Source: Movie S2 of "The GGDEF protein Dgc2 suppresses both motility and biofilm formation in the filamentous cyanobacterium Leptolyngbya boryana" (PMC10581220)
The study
The authors compare a laboratory wild-type strain (dg5) with strains altered in dgc2, a gene encoding a GGDEF-domain protein (a putative diguanylate cyclase, the type of enzyme that makes the signalling molecule c-di-GMP). They examine filament behaviour, colony patterns and biofilms.

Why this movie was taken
It is a long observation of single filaments, to complement tracking over minutes and help separate active movement from displacement caused by growth. Left panel (A): wild type. Right panel (B): Δdgc2, in which the dgc2 coding sequence is replaced by a kanamycin resistance gene. Cell suspension was spotted on solid BG-11 medium and one field per strain was filmed from immediately after inoculation, with a 4× objective. No fluorescent marker is described; filaments appear dark on a pale background. The printed clock (read as hours:minutes) runs from 00:00 to 98:55; the frame interval is not stated. For the wild type, focus was adjusted by hand several times, shifting the image by about 3 pixels. Scale bars 500 µm.

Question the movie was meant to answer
How do the position, shape and number of filaments change over about 100 h in each strain, and do the strains differ?

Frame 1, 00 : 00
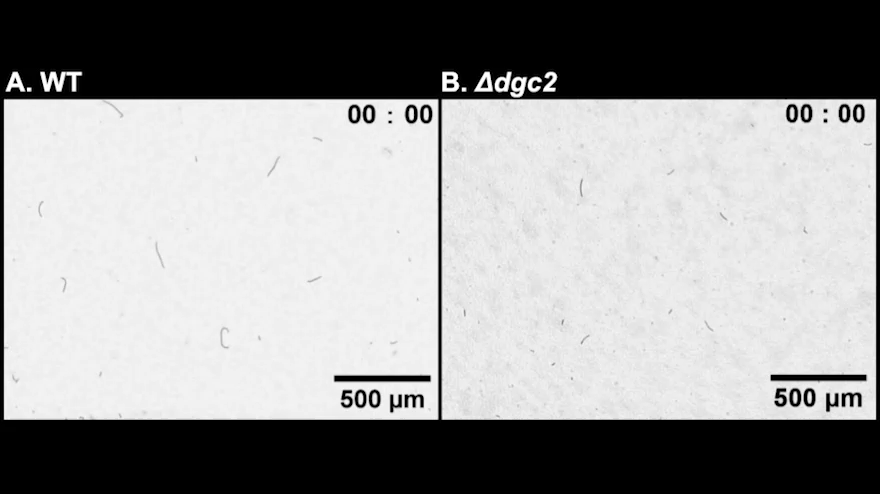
Each dark thread is a filament (trichome) of *Leptolyngbya boryana*, a chain of photosynthetic cells joined end to end. Cells throughout the chain can divide across its long axis, so growth lengthens the filament and pushes its ends apart, while breakage makes new, shorter filaments. Many filamentous cyanobacteria also glide over surfaces, probably using type IV pili and secreted polysaccharide; gliding moves the whole filament, whereas growth shifts the ends relative to each other and can bend a thread held by the agar. In many bacteria, c-di-GMP made by GGDEF enzymes favours attachment and matrix production over movement. Losing Dgc2 might therefore release motility, but its enzymatic activity is only inferred, and the effect could differ here.

Just after spotting, both strains are sparse, separate filaments with no colony or bundle. Wild-type filaments are straight, gently curved or hooked, the longer ones roughly 100–150 µm. The Δdgc2 filaments are mostly shorter, about 30–90 µm, perhaps because the starting culture was more fragmented; one field cannot establish a strain difference. The smallest specks cannot be safely called cells at this magnification. A single frame says nothing about motility, so these positions and lengths are the baseline for separating gliding from growth.

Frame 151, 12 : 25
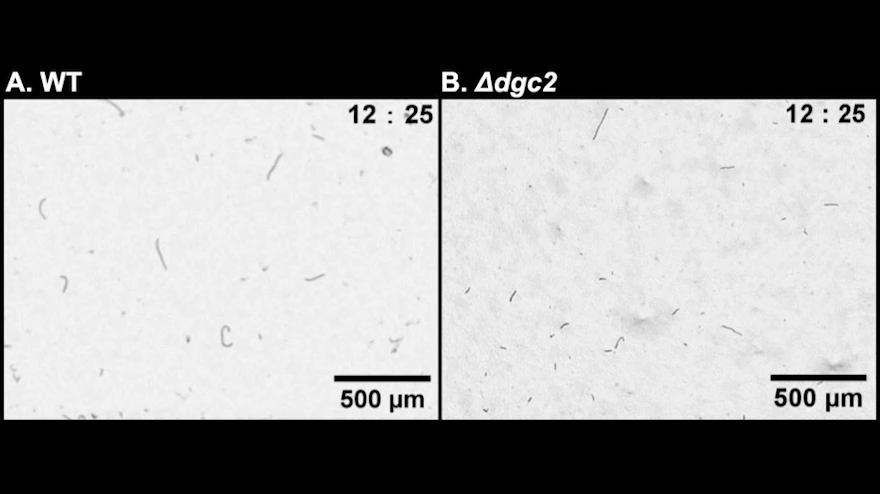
Δdgc2 filaments relocate whole from the first minutes, while wild-type filaments stay where they landed. Every recognisable wild-type filament, including the C-shaped one, keeps its place and curvature with little lengthening.

In Δdgc2, one filament covers about 300 µm in the first 55 min and then rests for hours. Another turns and advances in steps, nearly 600 µm by 08:25, about 200 µm of it after 06:15, then stops. A third swings round within 15 min, then holds its place, re-orients once near 06:30 and nearly doubles in length. The long filament near the top rests and lengthens until 11:55, backs up about 40 µm, then slides away lengthwise in the opposite direction, over 200 µm between 12:15 and 12:25, or about 0.4 µm/s.

Growth moves the ends a few tens of micrometres, too little for these jumps. Drying liquid could carry filaments in the first minutes, but late, separate moves and a reversal beside stationary neighbours favour intermittent gliding. Lower c-di-GMP might relieve a block on gliding, though neither it nor the motor is visible here. The extra Δdgc2 filaments probably include arrivals, so counts do not measure reproduction.

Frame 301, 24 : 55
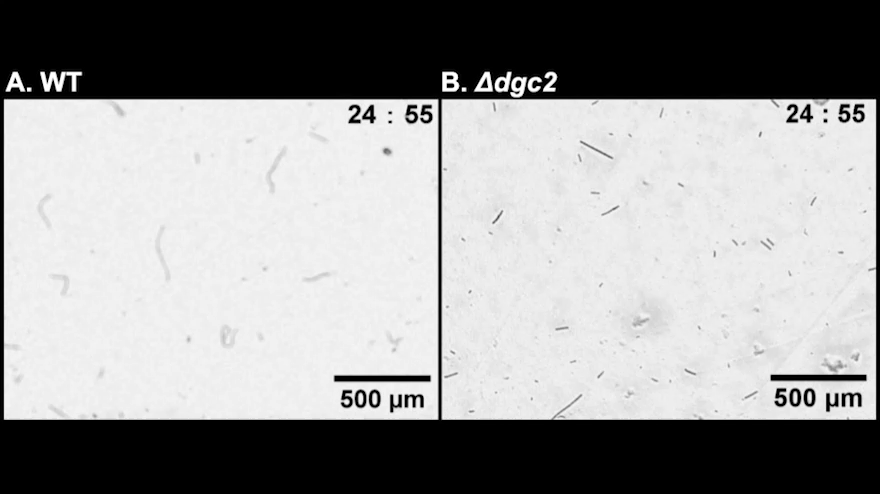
Wild-type filaments are now growing clearly while staying anchored. The central filament lengthens from roughly 160 to 270 µm, the upper-right one also extends, and the C closes into a small loop as its ends grow around. New cells inserted along a chain held to the agar probably push it into these sharper bends, so the lack of travel is not explained by dead or arrested cells.

Δdgc2 passes from occasional moves to widespread movement. Within ten minutes nearly all filament length stays in place until about 12 h, but only about half does by 20–25 h, while marks in the agar stay fixed, which rules out stage drift. The change is gradual: from 13:25 to 16:55 one long filament repeatedly shifts and turns while short neighbours still rest, and from about 20:00 many short filaments, about 50 µm long, cross the field. Gliding is the likeliest cause. Most short filaments cannot be followed even at ten-minute spacing, so a rise in number from breakage cannot be separated from arrival. A long filament folds into a hairpin at 22:15–22:35 and is straight again by 23:15, as if its leading end had stalled and then freed itself. Side-by-side pairs at 24:55 formed within the last ten minutes, so they show that moving filaments meet and align, not that they bundle.

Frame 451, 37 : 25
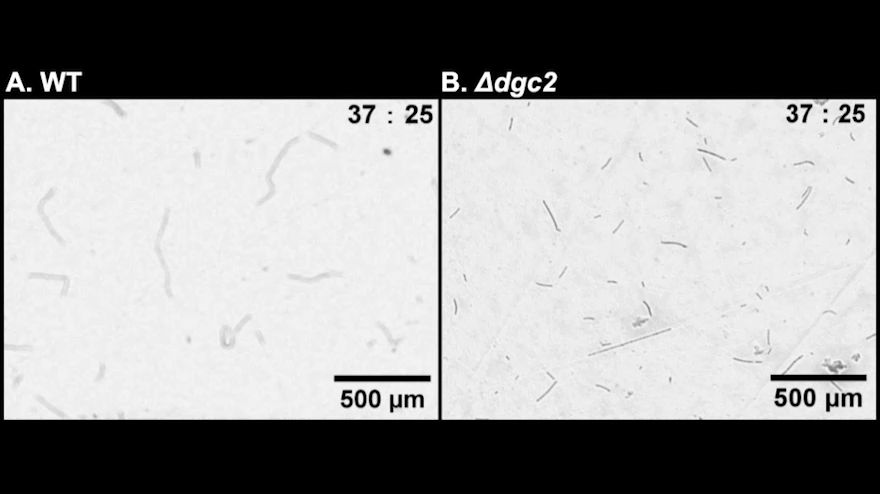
Wild-type filaments keep growing without leaving their places. The central one lengthens from about 280 to 460 µm, equivalent to doubling in roughly 17 h. The loop sends out a straight end from 29:05, and the upper-right filament extends until it appears to meet its neighbour, so here growth alone brings filaments together.

Δdgc2 is most mobile early in this interval, when less than half of its filament length stays in place over ten minutes, and now gives strong evidence of gliding. A pale, straight filament shuttles along one line between 26:55 and about 31:00: it advances nearly 600 µm by 28:35, drifts back, dashes about 480 µm further back by 30:25 and returns within half an hour. Travel along the long axis with repeated reversals fits active gliding, not drift or growth. After resting it slides back once more, and from about 34:30 it stays put. It lengthens from about 270 to 460 µm, a doubling in roughly 14 h, so ordinary cell division is enough and Δdgc2 grows about as fast as wild type.

The side-by-side pairs of 24:55 are gone ten minutes later, so those contacts were transient. Other filaments bend into hooks, and from about 33:00 more and more of them hold position: about four fifths of the filament length now stays in place over ten minutes.

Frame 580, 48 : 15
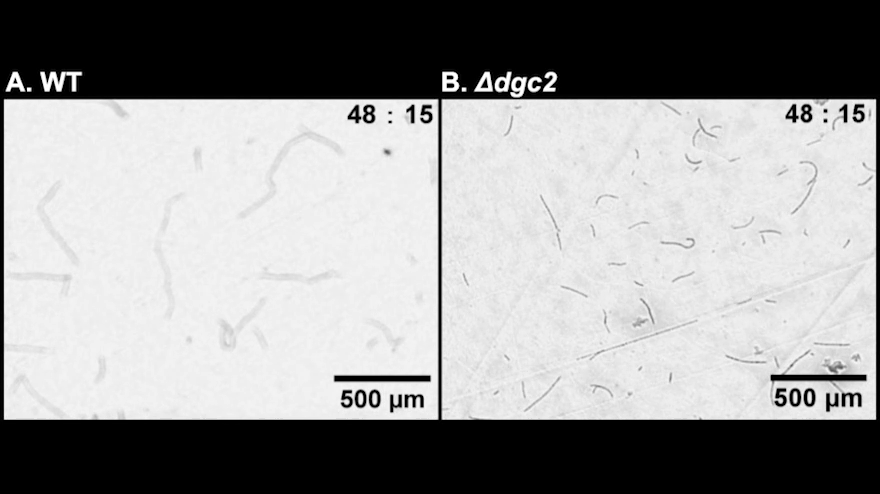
Δdgc2 filaments are settling: by 44:00 about 96% of their length stays in place over ten minutes, against less than half at 27 h, and they elongate where they lie. The hooked central filament keeps its place from 39:15. At upper right, two filaments lie nearly end to end by 39:15, then lengthen into an almost continuous curve. Motility is therefore not constant in this strain; filaments may switch to an attached state, or drying, nutrients or crowding may hold them.

The pale filament that had shuttled now rests and grows at both ends, with surface features along it drifting apart as expected when cells divide all along the chain. It gains from about 460 to 750 µm, doubling in about 16 h, close to wild type. Near 41:45 it apparently breaks near one end, and the two growing fragments then slide past each other and overlap. A faint straight groove in the agar now shows beside it and beyond its ends, perhaps deepened by earlier passes.

Holding is reversible. The long filament near the top rests until 46:55; by 47:05 it has split in two, and the pieces curl and glide off separately within half an hour, leaving a faint trace where it lay.

Wild-type filaments only grow: the central one reaches about 660 µm, and two horizontal ones extend mainly at one end while the bent opposite end barely moves, suggesting uneven anchorage.

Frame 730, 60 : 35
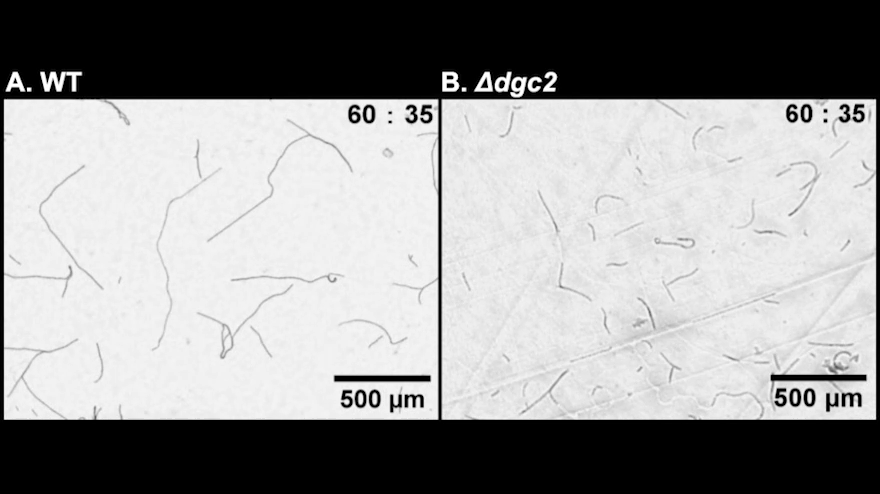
Δdgc2 filaments remain mostly at rest through this interval: about 97% of their length stays in place over ten minutes, and they grow where they lie. The central hooked filament curls at both ends, consistent with growth while attached.

The few departures are therefore clear. At 51:25 the long resting filament breaks near its middle. One fragment, roughly 270 µm long, bends out of line at the break and leaves with its hooked end foremost; its tail is drawn out after it, and by 53:15 it is clear of the line, following a sinuous course and leaving a pale track, perhaps secreted polysaccharide or a furrow pressed into the agar. The fragments on either side stay and keep growing until, from about 59:45, one glides roughly 300 µm along the groove. Between 58:05 and 58:45 a short filament lying end to end with a neighbour slides about 170 µm across a gap to the next and stops there, also leaving a pale trace. Breakage thus happens here, and some released pieces become mobile while the rest hold on; what triggers it is not visible.

Wild-type filaments still only elongate: the central one goes from about 660 to 1,100 µm, keeping the roughly 17 h doubling time, and the horizontal one's end coils tightly, probably buckling against local attachment. Their thinner look is refocusing. Wild-type growth is vigorous; what is missing is travel.

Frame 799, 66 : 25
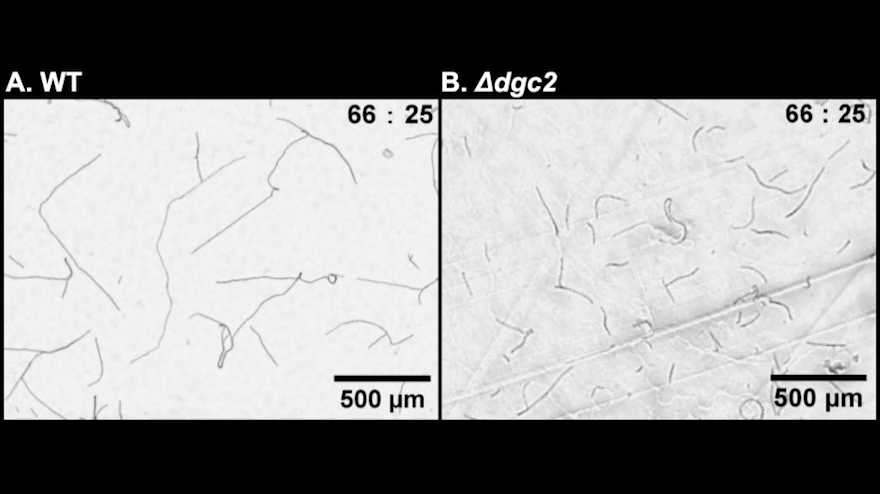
After about twenty hours of mostly resting, Δdgc2 filaments become mobile again, a few at a time, and those leaving the groove deform and tangle. By 63:35 one has turned out of it; by 65:25 its far end is crumpled into small loops, probably because that end stalls while the rest keeps pushing. An hour later that shape is gone and several filaments cross in a knot astride the groove, too fast for growth. Self-adhesion or shared slime might hold them, but this contact could be as transient as the earlier pairs.

The central hooked filament, folded like a hairpin at 60:45, refolds within an hour, then curls into an S, so growth while attached, my earlier reading, is not enough: it probably moves actively while partly stuck. The upper-right arch rests until 65:25, then is replaced by a differently curved filament, while close neighbours stay put. A ring, present from 61:35, may be a filament circling on itself, though rotation cannot be seen.

Wild-type filaments still only elongate, the central one to about 1,400 µm at the same doubling time. Growing ends now touch neighbours, without visible bundling.

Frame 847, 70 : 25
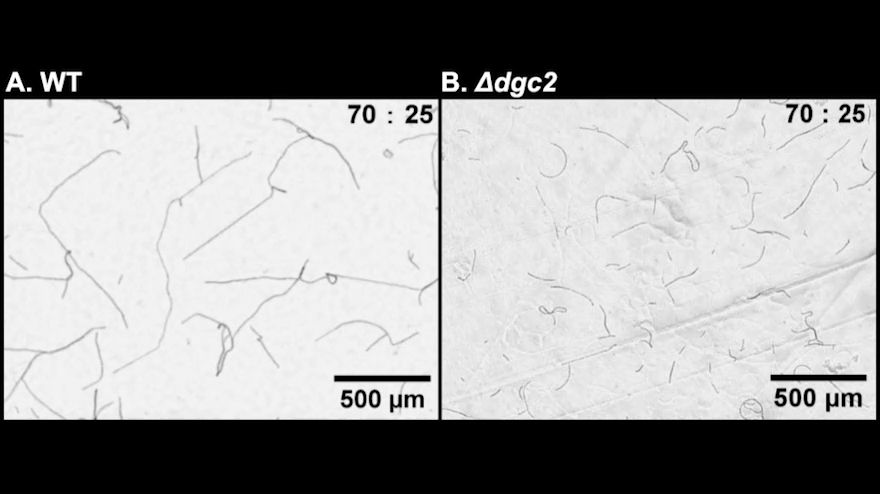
Δdgc2 filaments keep switching between holding on and gliding, and the central one, which had kept its place since about 39:15, now leaves. It writhes and refolds beside a depression in the agar until 69:05 and stretches away by 69:45. By 70:25 a looped filament, probably the same one, lies about 200 µm off, with the depression empty. This supports active movement while partly stuck; dents like this might come from filaments pressing or secreting.

The knot astride the groove loosens within about an hour, so that contact was indeed transient. Near the top, a long filament passes through arc, U and folded shapes, then is gone, while two short arcs beside it stay put. Elsewhere filaments coil into rings and a figure-eight, probably when a leading end stalls or turns back. The thinner filaments at 70:25 probably reflect focus.

Wild-type filaments still only elongate, the central one to roughly 1,550 µm. New kinks in it and in a shorter filament suggest growth buckling against attachment.

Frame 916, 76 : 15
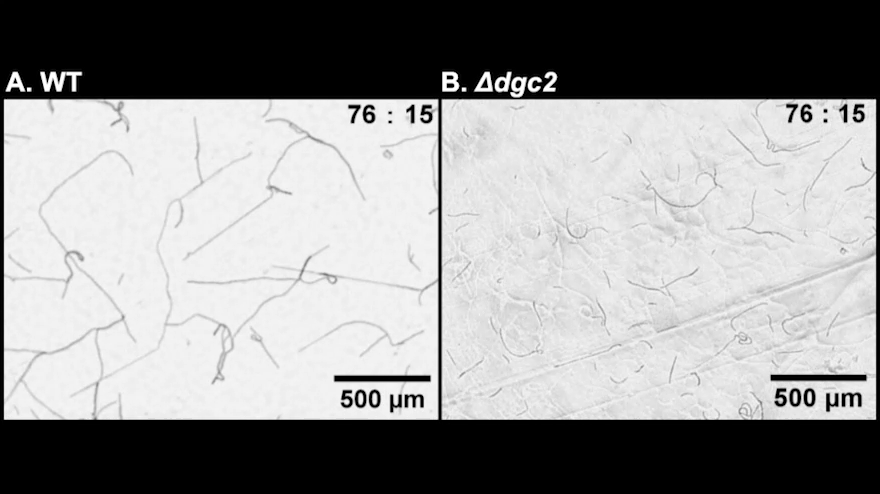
Δdgc2 filaments keep gliding, folding and stalling, and the steady filaments among them make the contrast sharp. A long filament, or a closely paired one, lies folded like a hairpin beside the depression at 72:15. Probably the same one is stretched out with a doubled tip by 73:15 and crumpled into loops by 74:15. A leading end that stalls or reverses while the rest advances would produce these folds. Near the top, filament ends refold from 72:15 to 76:15 within roughly 100 µm, so local sticking can outlast the earlier knot. The Y-shaped pair below barely moves. A large ring seen at 71:25 is gone by 72:15, whereas a smaller one persists from 72:15. Faint concentric marks beside a curved filament at 75:15 hint that some filaments circle, leaving slime or furrows.

Wild-type filaments still only elongate, the central one to roughly 1,900 µm, near the earlier doubling time. Its side kink grows into a hook, and a neighbour's extending end reaches it by 74:15, making contact through growth rather than travel.

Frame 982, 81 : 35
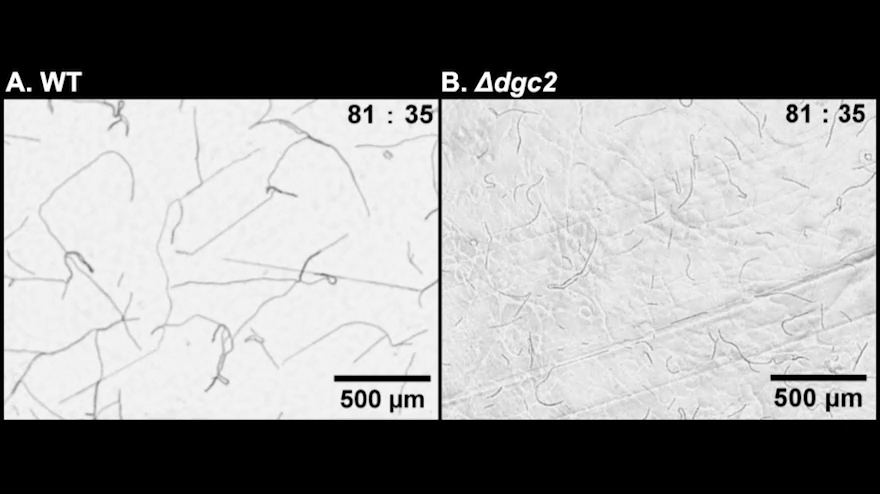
Δdgc2 filaments keep rearranging within an hour, and even long-lived contacts come apart. The Y-shaped pair I called nearly still becomes sinuous by 77:05 and has separated into different shapes by 77:55, so sticking delays gliding without ending it. Near the top, a crumpled tip straightens by 77:05, and tips along the same curve refold at 77:55 and 78:55. A faint curved trace remains after the filament has largely cleared it, probably a furrow or slime that could guide later passes. A few short filaments near the Y's former place barely move. At 81:35 a doubled filament lies among the moving ones, either one folded back on itself or two aligned.

Wild-type filaments still only elongate. The pale horizontal one's free end advances roughly 250 µm, and the one below grows into contact with the central filament. The central filament's main course gains only about 10%, but the hook that began as a side kink lengthens from about 150 to 240 µm and looks darker than a single filament, so it is probably a narrow doubled fold. Counting both strands brings the gain to roughly 20%, near the 24% its earlier doubling time predicts: growth has not clearly slowed, and part of it is being pushed sideways into the fold.

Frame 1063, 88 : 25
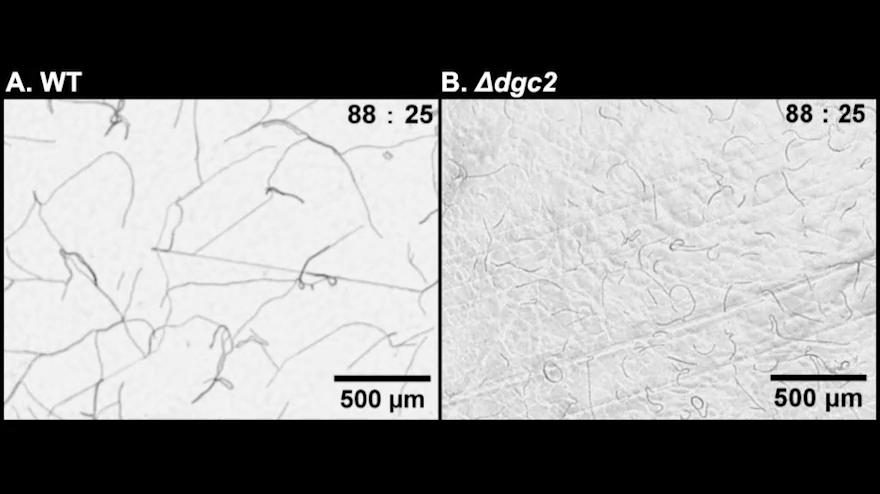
Δdgc2 filaments go on gliding and stalling, and none has yet settled into a lasting bundle. Straight filaments meeting the groove at 82:45 have left those positions by 83:55. At upper right, a long filament forms a lasso at 85:05; an arch roughly 500 µm long with a crumpled tip follows at 86:15, and by 87:15 there is a tangle about 100 µm across, gone by 88:25. This may be one filament whose leading end stalled, though identity is uncertain across hourly gaps. Close by, a small crescent rests from 83:55 to 87:15 and a short wavy filament barely shifts, so sticking is local and individual.

Wild-type filaments still stay anchored and elongate. The pale horizontal one's free end advances at about 45 µm/h, as in the hours before, until near 84:45 it meets the bent tip of an oblique neighbour. That neighbour's own tip has reached the central filament's folded hook by 83:45 and the central filament itself by about 85:45. From there the pale filament's end can no longer be told apart, and the two seem to run on side by side as one darker strand, a first sign that growth alone can lay wild-type filaments together. Small loops grow near the pale filament's crossing, where growth probably buckles. Elsewhere a rounded bend sharpens into a spike and a hook collapses into a narrow fold.

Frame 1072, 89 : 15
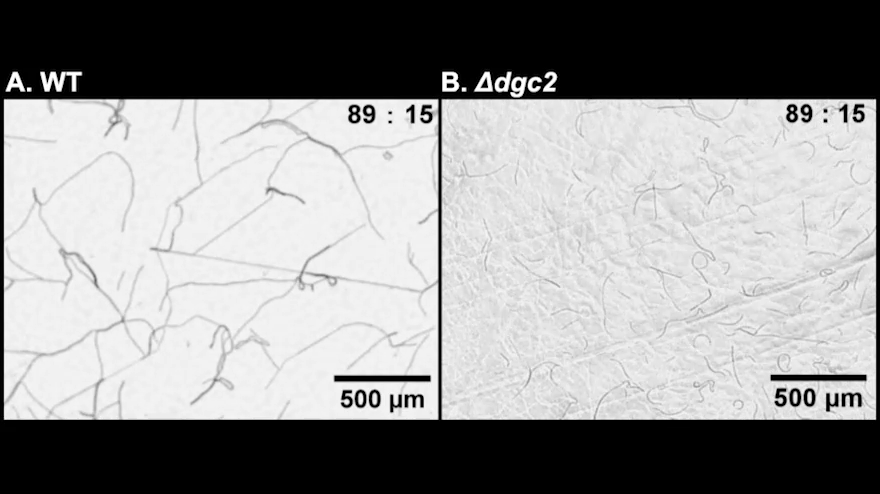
Finer sampling shows that Δdgc2 filaments fold, crumple and straighten again within tens of minutes. Left of centre, what is probably one filament is looped at its leftward end at 88:25 and folded like a hairpin by 88:35. That end crumples into small loops from 88:45 to 88:55, then by 89:05 the filament is drawn out into an S with a loop at its opposite end, some 200 µm toward the groove. That loop holds its place at 89:15 while the rest changes shape. This fits an end that stalls while the rest pushes, then a release, perhaps with a reversal of gliding.

A wide ring near the groove is gone within ten minutes, and a smaller one there lasts about ten, while a short wavy filament nearby never moves. Because shapes turn over this fast, my matches of individual filaments across hourly gaps were less secure than I implied.

Wild-type filaments show no clear change, as expected: their doubling time predicts only about 3% elongation.

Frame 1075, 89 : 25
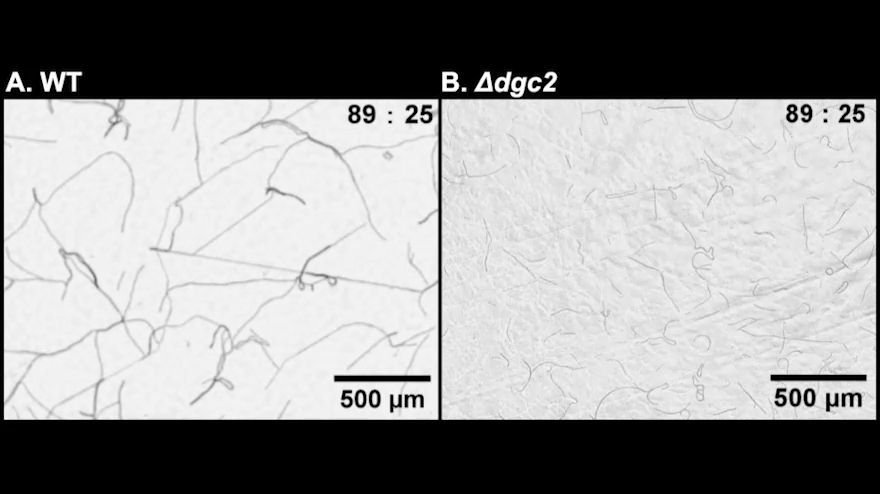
Δdgc2 filaments again glide and buckle within ten minutes. Next to a neighbour that holds its place, what is probably one straight filament of similar length shifts about 110 µm, mostly along its own axis and turning by about ten degrees, roughly 0.2 µm/s; a crossing contact becomes an end-to-end one. Growth cannot do this, and the still neighbour excludes drift, but over a single step its identity is only likely.

Elsewhere, thrust seems to meet local sticking. A long arc about 350 µm long is replaced by a shorter, upright thread with small loops midway, probably the same filament compressed as its two parts push toward each other. Another filament's folded tip crumples as the ring beside it opens, and a tangle near the lower edge becomes a narrow stack of folds. The open ring near the groove stays put, but its gap seems to have moved, a tentative hint of circling. The fainter agar texture is a change of focus.

Wild-type filaments show no clear change, as expected over ten minutes of growth alone.

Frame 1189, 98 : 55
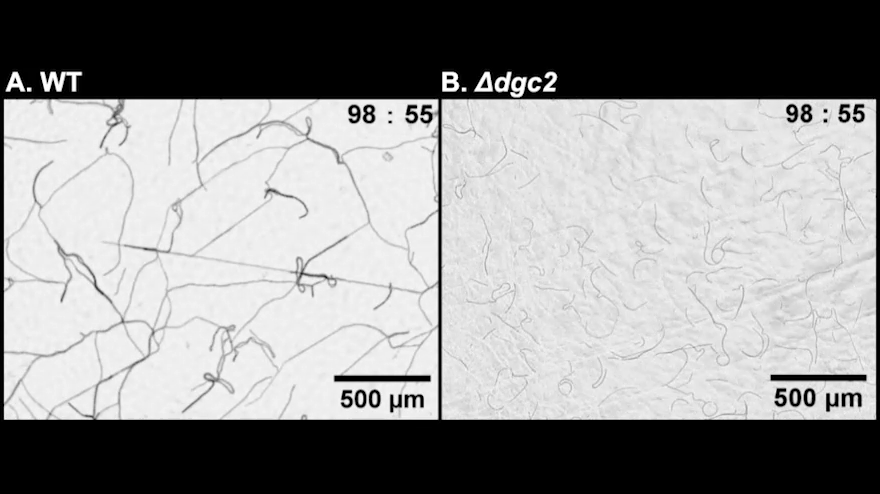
Δdgc2 filaments keep gliding and sticking to the last view, and still form no lasting bundle. A small hooked filament that had rested since 89:25 is gone by 95:45, while a forked one and a hook above it hold their places from 94:15 to the end. Close by, a long filament is crumpled at its tip at 95:45, J-shaped at 97:15 and beside a coil at 98:55, if it is the same one. Crossing filaments near the right edge at 98:55 may be another passing contact.

Wild-type filaments remain anchored. Beyond the central filament, the ends of the pale filament and its oblique neighbour push on together as one dark double strand. By 98:55 a single faint end, probably the pale filament's, leads at about 290 µm past the central filament and the other ends about 110 µm behind it, so contact has not stopped growth but has laid two filaments side by side. Loops and folds elsewhere keep enlarging.

Overall, wild-type growth builds a fixed web of long, partly paired filaments, whereas Δdgc2 filaments remain mostly short, numerous and scattered, partly because they break and the pieces glide apart. Dgc2 therefore probably restrains gliding, plausibly through c-di-GMP, though one field per strain cannot prove it.

